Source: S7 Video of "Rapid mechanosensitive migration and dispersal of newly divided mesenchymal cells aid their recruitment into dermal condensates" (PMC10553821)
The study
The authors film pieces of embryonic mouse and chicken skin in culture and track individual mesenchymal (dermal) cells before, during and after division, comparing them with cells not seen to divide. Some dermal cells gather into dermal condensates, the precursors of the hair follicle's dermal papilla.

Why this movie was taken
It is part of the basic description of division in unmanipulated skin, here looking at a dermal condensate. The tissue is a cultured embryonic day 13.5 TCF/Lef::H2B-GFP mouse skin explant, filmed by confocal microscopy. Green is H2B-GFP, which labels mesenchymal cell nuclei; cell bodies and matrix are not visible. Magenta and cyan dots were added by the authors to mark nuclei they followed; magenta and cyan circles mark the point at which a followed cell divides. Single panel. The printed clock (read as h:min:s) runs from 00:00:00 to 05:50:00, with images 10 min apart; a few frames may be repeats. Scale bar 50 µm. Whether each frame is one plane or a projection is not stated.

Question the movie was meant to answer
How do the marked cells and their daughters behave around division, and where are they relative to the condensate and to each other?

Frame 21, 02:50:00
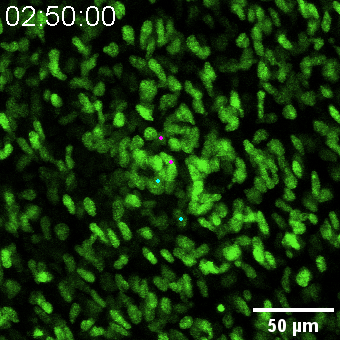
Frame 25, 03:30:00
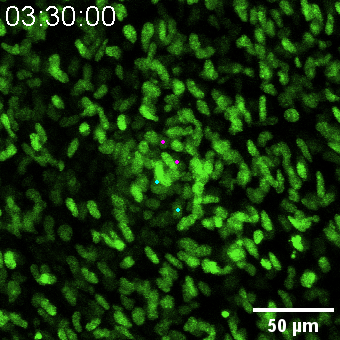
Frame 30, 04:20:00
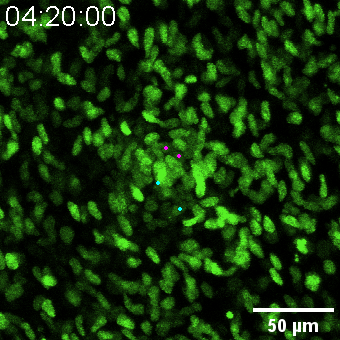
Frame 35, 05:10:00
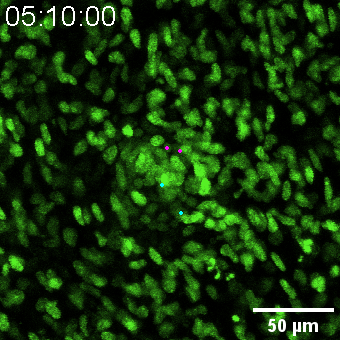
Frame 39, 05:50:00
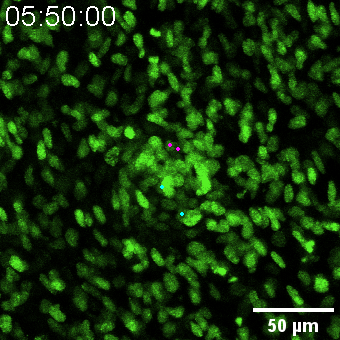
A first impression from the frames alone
The magenta sisters re-approach while their pair axis turns by about 50 degrees, from pointing into the cluster to lying along its margin. Seen: the marks are about 14 µm apart with a steep axis at 02:20. They are about 8 µm apart and nearly at right angles to that axis by 05:00-05:20, and about 5-6 µm apart at the end. The sister that began inside the bright cluster travels to its upper margin. The cyan pair keeps nearly the same axis from 03:30 on, so rotation of the whole field cannot explain the turn. Inference: the cells may be rolling or flowing around the forming condensate, or being extruded together from its core, rather than simply adhering to each other. Dot placement and projection of a pair tilting in depth are rival explanations: a tilt would also shorten the apparent spacing.

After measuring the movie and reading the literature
Two condensate sister cells regroup and turn
In cultured embryonic mouse skin, the marks on two sister cells born in a forming hair-follicle condensate first drift apart, then come back together while the line joining them swings by about 50 degrees; nearby trackable nuclei do not turn this way, but the depth needed to prove it is missing.

Depth is missing from this movie, and one of the two sisters cannot be seen apart from its dot. What follows is therefore about marks in a flat image.

Most newborn dermal cells race apart after division; those born inside a condensate stay close, as the source paper says. Does one S7 pair also come back together while turning?

The marks do. The magenta sisters are 14.1 µm apart at 02:20, spread to 17.2 µm, then close to 8.2 µm by 05:00 and 5.5 µm at the end. Their axis turns 54°, then relaxes to a net 40°. This exceeds mark jitter but is no right angle. The cyan pair also closes, from 28.3 to 20.7 µm, with little turn. Relative to the condensate, the magenta axis goes from roughly radial towards tangential.

Is the condensate turning or shrinking? Bright neighbours say no. Flow that recovered a known 3° rotation finds none for the field and 5-10° in the opposite sense around the cluster. Virtual pairs carried by that flow keep their spacing, median ratio about 1.0; none of 9,407 closes as far as the magenta sisters. The flow cannot see dim nuclei in another plane or cells sliding past each other. Joint extrusion fits poorly, since only the lower sister moves outward.

Is the track trustworthy? Partly. The upper mark lies on a faint nucleus in 10 of 16 frames, the lower in none. Tilt in depth may contribute, as the final spacing is about a nuclear width. As sole cause it needs some 16 µm of depth change, while most daughters in general stayed in plane.

Seven pairs outside condensates end at 0.94-1.00 of their maximum spacing, though four were followed for less time; one turns 50° while dispersing, so turning alone is not special. The best support is in the paper. Fig 1J shows outlined condensate sisters closing from about 12 to 8 µm while their axis turns about 40°, away from radial. The text reports only limited displacement and closeness. So 3 of 3 condensate pairs close and 2 of 3 turn.

My reading is that confined sisters rearrange individually, one slipping past neighbours to lie beside the other (about 50%). This fits slow, individual movement reported in condensates; the cause is untested. Whether it is a rule cannot be told from three pairs. The original stacks of all seven condensate divisions would settle it: true spacing and angle to the radius, against non-sister neighbours.

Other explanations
1. Tilt in depth (about 22%, or adding to the main explanation). FOR: Methods used maximum projections for angle analysis and the frames look projected; condensates are several nuclei deep in S3 Fig. AGAINST: keeping 17.2 µm true spacing at a projected 5.5 µm needs about 16 µm of relative depth, whereas 86% of tracked daughters stayed in plane over 3 h at 6 µm slices (S1B Fig; not measured in condensates). Pure tilt cannot turn the projected axis without sideways motion.
2. Mistracking of the lower sister (about 18%). FOR: hidden start, jumps, never on a distinct blob. AGAINST: authors probably tracked in the z-stack (inference); a similar event is outlined in Fig 1J.
3. Rolling or flow of the condensate carrying the pair (about 7%). AGAINST: local rotation at most about 10° and of opposite sense. FOR: flow is blind to dim nuclei in another plane; placode epithelium shows rotational flow (PMC10866703).
4. Joint extrusion from the core (about 3%). AGAINST: only the lower sister moves outward overall (about 4 to 12-13 µm); the upper one starts and ends about 15-16 µm from the brightness centre (16.7 to 13.0 µm with a fixed centre).
5. Overall compaction: not supported (median spacing ratio about 1.0). Drift or whole-field rotation: excluded (about 0°).

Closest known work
PMC10553821 (source, opened) is nearest: same closeness of condensate daughters, and Fig 1J pictures the same closing with turn. Left as new: only the measurement that spacing peaks and then falls (3 of 3 pairs) and that 2 of 3 pairs turn away from radial.
PMC6107334 (opened): live tracking in dermal condensates; cells inside move slowly, do not assort randomly and are quiescent. Same tissue; no sister pairs after division in the passages read.
PMC5507405 (opened): same reporter and explants; cells enter condensates individually, without collective migration; no sister-pair angles in the passages read.
PMC10866703 (opened): rotational flow around the placode; epithelium, not dermis.
PMC5702049 (opened): intestinal-organoid sisters stay adjacent (6 µm) or separate (12.9 µm); epithelium, no radial-to-tangential turn.
PMC6277200 (opened): fly gut cells re-orient during mitosis; different stage and tissue.

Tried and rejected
Drift or whole-field rotation (rejected). Carriage with the bright cluster (opposite sense). Compaction (neighbour spacing about unchanged). Blob detection to confirm the lower sister (failed, 0 of 16; upper 10 of 16). Turn as specific to condensates (rejected: S3 cyan pair turns 50° while dispersing). The S8 scale in a check was wrong; a check re-measures the bar (80 px) and replaces those spacings. The "R" entries for S8 in a check are not sister pairs.

